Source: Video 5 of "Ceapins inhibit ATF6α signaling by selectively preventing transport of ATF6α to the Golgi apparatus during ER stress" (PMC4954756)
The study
ATF6α is a membrane protein of the endoplasmic reticulum (ER). During ER stress it is carried to the Golgi apparatus, where proteases cut it and release a fragment that enters the nucleus. The authors use Ceapins, pyrazole amides found in a screen for modulators of ATF6α signalling, to study these steps.

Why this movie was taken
It is one of a set comparing vehicle, an ER stressor (thapsigargin), and Ceapin analogs with or without the stressor. By its caption and file number, this one is Ceapin-A1 alone (10 µM), without stressor; the treatment is not printed in the frames, so this cannot be confirmed from them. Human U2-OS cells stably express GFP-ATF6α, shown in greyscale; the released fragment also carries GFP. Single panel, spinning disk confocal, one frame per minute, clock from -5 to 139 min. Time 0 is the frame just before compound addition. No scale bar is visible in the frames seen.

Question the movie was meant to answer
Does Ceapin-A1 by itself change where GFP-ATF6α is in the cell, and if so, how and when?

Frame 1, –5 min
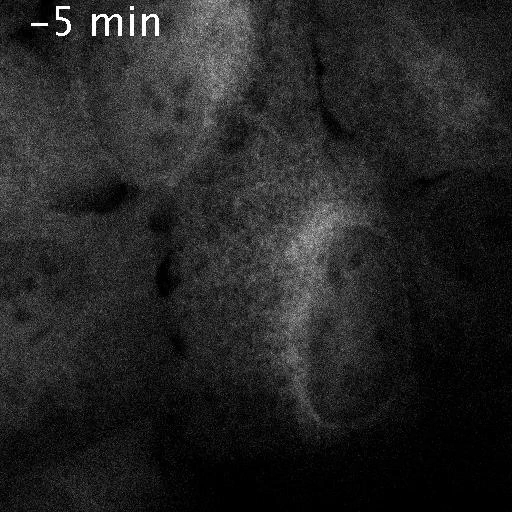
These U2-OS cells are holding GFP-ATF6α mostly in the ER, the expected resting state before any compound is added. ATF6α spans the ER membrane once, with its transcription-factor domain, here carrying GFP, facing the cytosol and its stress-sensing domain in the lumen. From other work, ER stress lets it enter COPII vesicles to the Golgi, where S1P and then S2P cut it, and the freed fragment goes to the nucleus to switch on chaperone genes. One tag therefore reports three places: ER, Golgi and nucleus. The experiment asks whether Ceapin-A1 alone shifts that distribution.

In the clearest cell, the protein spreads through the cytoplasm in a fine, hazy texture, is densest in the ER crowded along one flank of the nucleus, and traces the nuclear envelope, which is continuous with the ER, as a thin rim. No compact Golgi-like patch or discrete foci stand out, although a small Golgi pool could hide in the dense perinuclear ER. The nucleoplasm is dimmer than that ER but not empty, with darker spots that are probably nucleoli. This may be fragment from low basal cleavage, or out-of-focus light. Neighbouring cells differ in brightness, probably through expression level or focal height, so each cell is best compared with itself.

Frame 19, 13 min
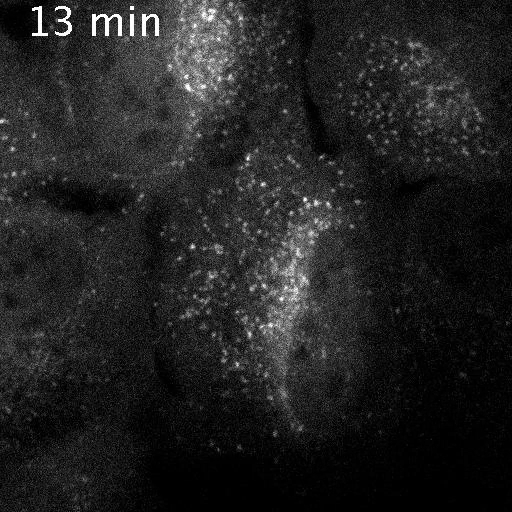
GFP-ATF6α is being gathered from its even spread through the ER into many small clusters, without the stressor if the treatment is as captioned. The protein stays diffuse through 4 min; the first foci appear at 5 min in the upper, central and right-hand cells together, are distinct by 6 to 7 min, and persist at 13 min. This shared onset points to the compound, and addition alone is unlikely to be the cause, because the paper's vehicle movie never forms foci. The total signal hardly changes while the grain sharpens and the haze thins in most of the outer cytoplasm, so existing protein is probably being concentrated; minutes are too short for new synthesis, and the paper's Ceapin-A1 movie with cycloheximide also forms foci within minutes.

The foci scatter through the cytoplasm and crowd the ER beside the nucleus, unlike a compact Golgi, and the nucleus gains no clear signal, so there is no sign of activation. Later work found that Ceapins tether ATF6α to the peroxisomal protein ABCD3 and keep it out of ER exit sites during stress [PMC6588346]. The scatter fits that, but without a second marker this movie cannot itself exclude exit sites or vesicles.

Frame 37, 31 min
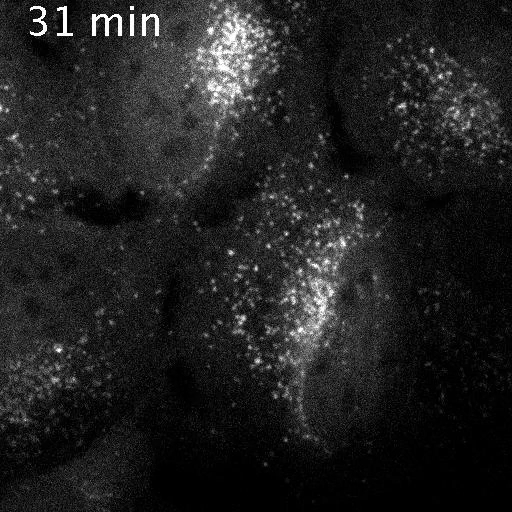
GFP-ATF6α stays clustered and is still being drawn in, but the fast phase is over: foci that took minutes to form now only sharpen, with no sign of dispersing by 31 min. In the central cell, the dense ER beside the nucleus, partly hazy at 13 min, breaks up into crowded foci, and the cell at lower left, mostly hazy before, now shows distinct ones. The slower change there may reflect expression level or focal height. The upper cell's nuclear rim also looks beaded, so protein in the envelope may be joining clusters, or foci may simply lie against it.

The foci neither merge into a compact Golgi ribbon nor give way to nuclear signal; the nuclei stay dimmer than the juxtanuclear clusters, with dark nucleoli. Thapsigargin would be expected to drive that Golgi-to-nucleus sequence, so a stable hold on uncleaved protein is the likelier reading. A tether would explain this persistence better than passing transport vesicles, though without a second marker the site remains unproven.

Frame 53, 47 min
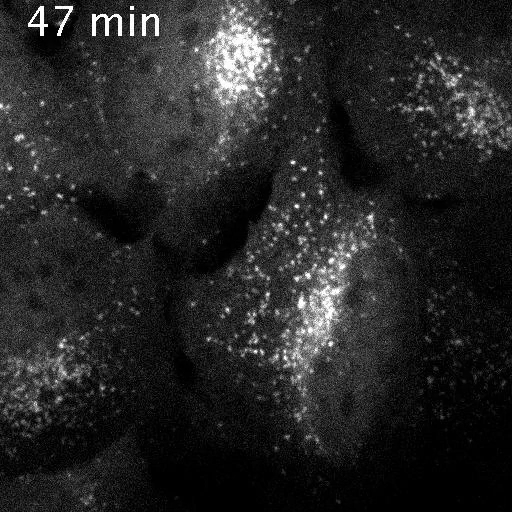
The cells keep GFP-ATF6α clustered through 47 min, so the protein looks held rather than passing through a brief transport step. The foci are not static, however. In the central cell's outer cytoplasm they change their arrangement within minutes, and some later lie in short rows, as if attached to ER tubules or microtubules. A tethered cluster carried by a moving organelle would behave this way, though single foci cannot be followed reliably between these frames.

The upper cell's juxtanuclear foci look brighter and more tightly packed, but still grainy. Crowding or a focus shift could explain this, and some Golgi entry cannot be excluded without a marker. No nucleus gains clear signal, which argues against substantial cleavage. The upper cell's beaded nuclear rim has faded, weakening the earlier suggestion that envelope protein was joining lasting clusters.

The gap between the upper and central cells widens steadily, probably through ordinary edge movement; nothing here ties it to ATF6α.

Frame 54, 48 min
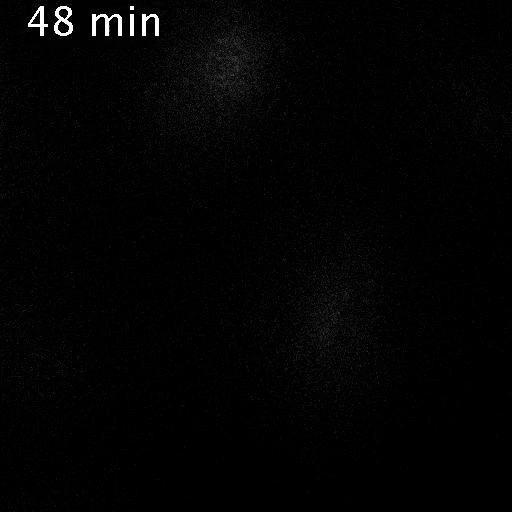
GFP-ATF6α has probably not changed its place in the cells over this minute. The foci vanish in every cell at once, along with the cell outlines, which points to the focal plane leaving the cells. Only faint, broad blurs remain, roughly over the upper and central cells' dense juxtanuclear pools, as expected when a confocal rejects most of the light from protein that is still there.

The biological alternatives fit poorly. Foci releasing their protein back into the ER would restore a visible reticular haze, and cleavage would send GFP fragment into the nuclei, but neither appears. Proteasomal degradation could lower the signal, but hardly in all cells within a minute, and it would not erase the cell edges too.

This frame therefore neither supports nor weakens the idea of a stable hold. If that hold persists, clusters should be present when focus returns, rather than having to form again over several minutes.

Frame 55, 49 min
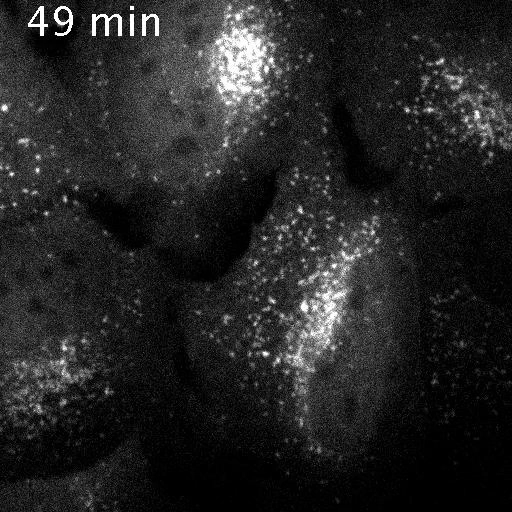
The cells still hold GFP-ATF6α in clusters: as focus returns, foci reappear in every cell at once, again densest beside the nuclei and scattered through the outer cytoplasm. This is what the previous note predicted if the protein had stayed in place. Clusters first took several minutes to form and sharpen, so complete dispersal and rebuilding within this minute is very unlikely, and the blank frame was almost certainly a loss of focus.

The hold on ATF6α has therefore probably lasted about 40 minutes since the foci first appeared. The upper cell's juxtanuclear pool remains grainy rather than ribbon-like, although some Golgi protein could hide within it. Its nucleus has a grey haze with darker, probably nucleolar spots, but stays far dimmer than the clusters, so substantial cleavage is not evident. The refocused plane may differ slightly, so small changes in brightness or focus number cannot be read as protein movement.

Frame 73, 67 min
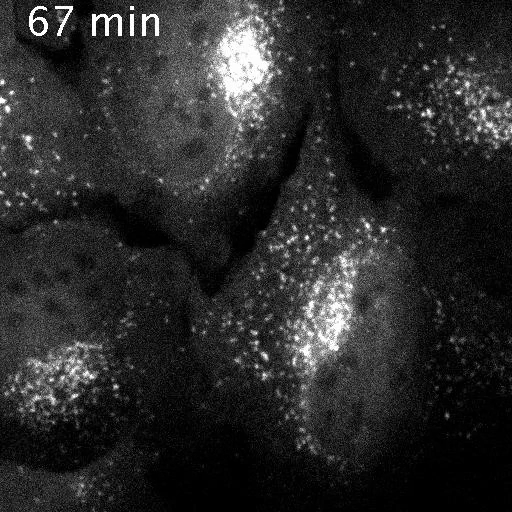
The cells keep GFP-ATF6α in clusters to 67 min, roughly an hour after the foci first appeared, so the protein behaves as if held at a site rather than passing through transport. The central cell's outer foci remain separate and rearrange without steadily thinning out, which suggests that their carriers move while the protein stays on them.

The lower-left cell's juxtanuclear foci become brighter and more tightly grouped from about 58 min. Clustered organelles may be drawing inward along microtubules, or more protein may be loading onto them, but a shift in focus could look similar. The pools stay grainy, although the upper cell's is too bright to exclude some Golgi protein. The nuclei remain far dimmer than the clusters, with dark nucleoli, but have begun to brighten slightly, by about a tenth in the central and upper cells and more in the lower-left one. The field as a whole brightens by a similar amount, so this does not yet show that fragment is being released.

Foci again line the upper nucleus's edge, so the earlier fading there was probably focal. The gap between the upper and central cells now narrows rather than widening steadily, as fits ordinary edge movement.

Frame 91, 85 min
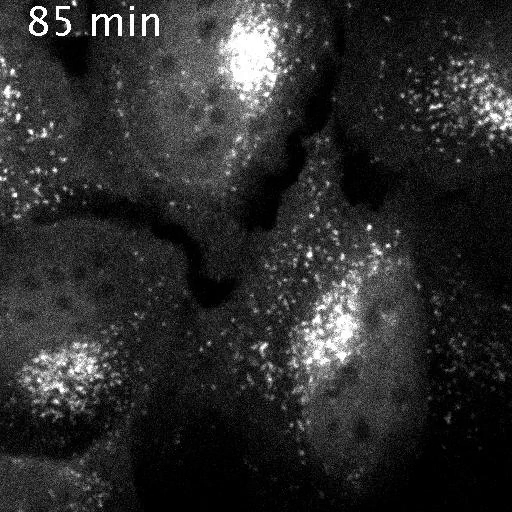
The cells still hold GFP-ATF6α in clusters at 85 min, but the clusters seem to be packing more closely beside the nucleus. The central cell's pool shortens along the nuclear edge into a denser group, and the lower-left cell's tightening continues beyond 67 min, making a focus shift less likely there. Carriers may be drifting toward the microtubule-organizing centre, probably by dynein, though changing cell shape could also crowd them. The outer foci keep rearranging and vary in number without steadily disappearing, so a complete inward collection is not occurring.

The pools remain grainy where they can be resolved; the upper cell's is too saturated to exclude Golgi protein. All three measurable nuclei are now slowly and steadily brightening, to about 15 to 40% above their level at 49 min, while the haze between the central cell's foci does not rise with them. A slow basal release of fragment would do this. However, nuclei in the paper's vehicle movie also brighten, so Ceapin need not be the cause, and this is far from a full stress response.

The upper cell's lower edge now appears to meet the central cell, interrupting the gap between them. This is ordinary edge movement and suggests that the cells remain motile.

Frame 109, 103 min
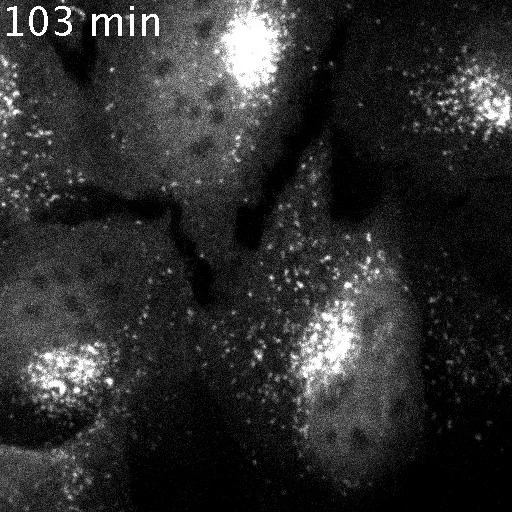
The cells still hold GFP-ATF6α in clusters at 103 min, about 98 minutes after foci first appeared, and the inward packing continues slowly. The upper cell's pool grows more compact and loses some foci along its lower flank, and the right-hand cell's loose scatter gathers into a tighter group. The central cell's pool hardly changes shape while its outer foci keep rearranging, so packing is uneven between cells. Movement of carriers toward the cell centre remains the likelier cause, though a focal shift could contribute.

The lower-left cell adds something new: a few coarser spots, and a bright crescent at the edge of its pool that takes shape from about 88 min and is clearest around 103 min. The protein may outline part of a larger organelle's membrane, or several clusters may have lined up around a vesicle; without a marker this is a guess.

The nuclei remain dimmer than the pools, with dark nucleoli, but the central one gains about a fifth over this interval and the upper one somewhat less, while the cytoplasm between foci does not brighten. Their slow rise is therefore real, and low-level release of fragment is possible. The upper and central cells stay in contact.

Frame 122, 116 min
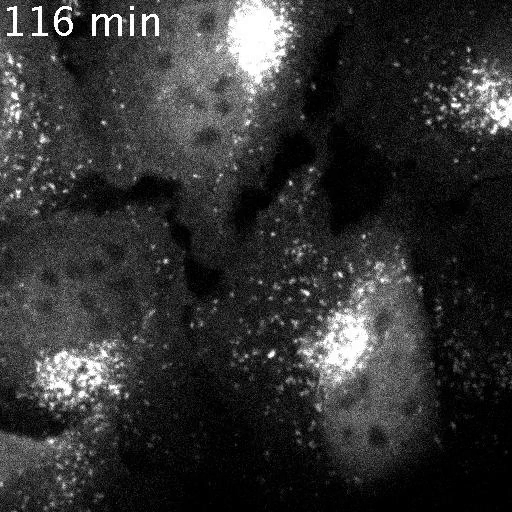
The cells still hold GFP-ATF6α in clusters at 116 min, and the central cell's pool, which hardly changed shape up to 103 min, now rounds into a more compact group. As its nucleus shifts, the pool moves with it, as expected if the carriers gather around the nucleus-linked microtubule-organizing centre. Some of that shift is shared by neighbouring cells and may be stage drift.

In the central cell's outer cytoplasm, a few adjoining foci draw together by about 106 to 109 min into one brighter, elongated spot that persists. Carriers may be bunching or being packed by movement along microtubules; fusion cannot be distinguished from close overlap. The lower-left cell's bright crescent is still clear to about 110 min, then thickens and blunts into a coarse patch in the same place. It is therefore a coarse structure lasting tens of minutes rather than a momentary arrangement of foci, though it still cannot be identified.

The central nucleus brightens by nearly a fifth, more than a focus change explains, because the rise is steady and the haze between foci stays flat. Low-level cleavage could cause it, as it could in unstressed vehicle cells, whose nuclei also brighten. The upper cell and its neighbours now bridge their gap at several points, leaving separate pockets, as motile edges commonly do.

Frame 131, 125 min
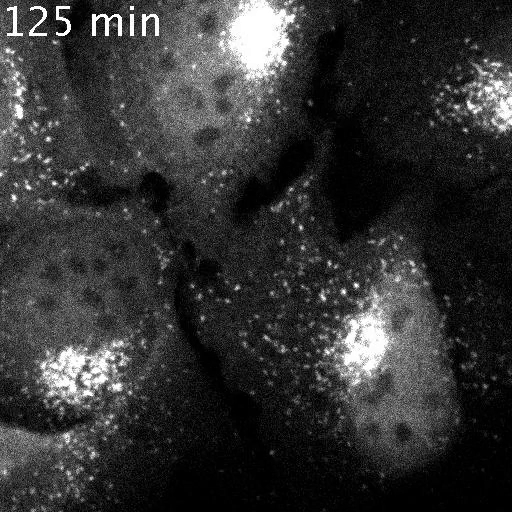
The cells still hold GFP-ATF6α in clusters at 125 min, nearly two hours after foci appeared, and the central cell's pool now travels with its nucleus. Both move away from the lower-left cell while the upper and lower-left pools barely shift, so this is real cell movement rather than the stage drift I allowed for earlier. The shared motion fits carriers gathered around a nucleus-linked microtubule-organizing centre. From about 121 min a narrow gap opens and lengthens between these two cells, probably as their edges separate or retract.

The bright outer spot in the central cell lasts to 124 min, changing shape, but is gone by 125 min, when a short row of dimmer foci lies nearby. It may have come apart, which would favour bunched carriers over fusion, but leaving the focal plane is also possible.

The central nucleus keeps brightening, by about a tenth over this interval, and is now about three times as bright as the cytoplasm between foci; the upper and lower-left nuclei hold level. The slow gain is thus uneven between cells, which fits differing low-level release of fragment better than a change in illumination.

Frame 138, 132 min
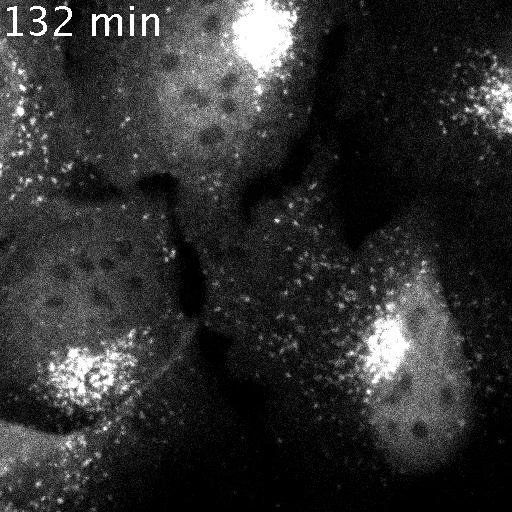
The cells still hold GFP-ATF6α in clusters at 132 min, and the central cell keeps moving away from the lower-left cell, its pool staying against the same flank of its nucleus. The lower-left cell shifts about half as far and the upper cell hardly at all, so most of this is cell movement rather than stage drift, and the nucleus and pool travelling together again fit carriers gathered around a nucleus-linked microtubule-organizing centre. The central cell's outer foci keep rearranging; they dim briefly at 128 and again at 132 min, which points to small focus changes.

Within the lower-left cell's pool, a dark curved gap partly encircles a knot of foci through this interval. It lies beside the earlier crescent rather than at the same place. The foci may skirt a vesicle or merely crowd around a space, so I would not name an organelle.

The gap between these two cells widens along its upper part but is now bridged lower down, as competing retraction and contact would produce. The central nucleus rises by about another tenth, including in the frames where the foci dim, so the gain is not a focus artefact; slow release of fragment remains possible.

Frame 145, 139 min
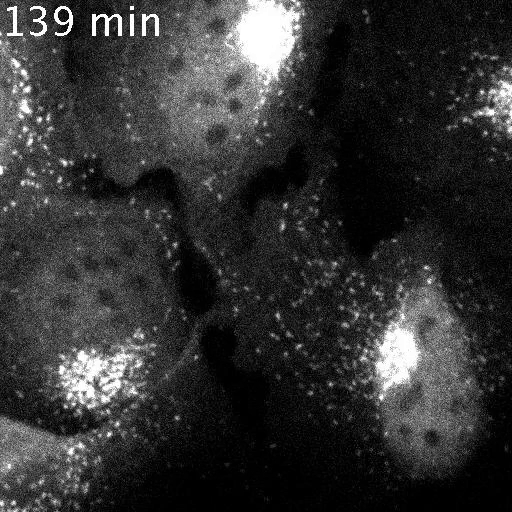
The cells end the movie still holding GFP-ATF6α in clusters, over two hours after foci appeared, with no return to diffuse ER signal. The central cell's outer foci are distinct at 133 min but dim again at 134 and 138 min before recovering, so these dips are probably focal. They keep changing arrangement while the pool stays against the nucleus, as expected of ATF6α held on moving carriers.

The dark gap in the lower-left pool narrows but remains among grainy foci. This pool and the central one shift in nearly the same direction while the upper pool stays put, so stage drift is not the main cause. The upper and lower-left cells separate where they had bridged, joining two pockets into one gap.

The central nucleus levels off at about twice its brightness at 49 min, and the upper and lower-left nuclei at about 1.6 to 1.9 times, while the haze between foci has thinned. Nuclei in the paper's vehicle movie also brighten, so this is probably basal and not caused by Ceapin.

If the treatment is as captioned, Ceapin-A1 alone gathers ATF6α within minutes. Without stressor, the movie cannot show whether activation is blocked. The site needs a second marker, especially since saturated pools could hide Golgi protein.

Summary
Resting U2-OS cells keep GFP-ATF6α spread through the ER and nuclear envelope (–5 min). Under stress, ATF6α would move to the Golgi and release a fragment to the nucleus; the paper's thapsigargin movie shows a Golgi-like patch by about 21 to 30 min. Here the protein stayed diffuse at 4 min, then formed foci in several cells at 5 min, which sharpened to about 25 min with little change in total signal at first. Existing protein was therefore probably being gathered. Later work found that Ceapins tether ATF6α to peroxisomal ABCD3 [PMC6588346], which would fit scattered, persistent foci.

The clusters lasted to 139 min; their one-frame disappearance at 48 min was loss of focus. Outer foci kept rearranging, while the juxtanuclear pools packed and brightened, the lower-left one from about 58 min and the central one after about 65 min.

The nuclei slowly brightened with nucleoli still dark. From 49 to 139 min the central nucleus about doubled, and the upper and lower-left ones reached about 1.6 to 1.9 times their starting level, while the haze between foci thinned.

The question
Yes: if the treatment is as captioned, GFP-ATF6α moves from diffuse ER to many foci between 4 and 6 min after addition, without stressor. The frames at 4, 5, 7, 13 and 47 min show this clearly, and 67 to 139 min show that it persists. The paper's vehicle movie forms no foci, Ceapin-A1 foci elsewhere in the set dissolve within minutes of washout, and they form even with cycloheximide, so the compound is very probably the cause and new protein is not needed.

It does not identify the foci. Scattered grains differ from a Golgi ribbon, but the saturated late pools could hide Golgi protein. Without stressor it also cannot show that activation is blocked.

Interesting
1. Clusters pack beside the nucleus over more than an hour, long after they form. Carriers may travel along microtubules to the organizing centre. The packing is fairly certain, and a Ceapin-A7 movie looks similar, but the mechanism is a guess. Nocodazole or dynein inhibition, with peroxisome, Golgi and centrosome markers, would test it.

2. The nuclei brighten steadily. The growing contrast with the nucleoli argues against light merely spilling from the pool. Nuclei in the vehicle movie also brighten, one about doubling, so this is probably not a Ceapin effect; basal cleavage, rising expression or mild imaging stress could do it. I am fairly sure of the rise and unsure of its cause. S1P inhibition, less illumination and blots for the fragment would separate these.

3. The pools and the whole field keep brightening, by nearly half overall after 49 min. The vehicle cells' ER brightens too, so accumulating GFP-ATF6α may keep loading onto the clusters, although packing of existing foci and cell shape also contribute. Confidence is low. Whole-cell volume measurements with and without cycloheximide, or photobleaching of a pool, would distinguish them.

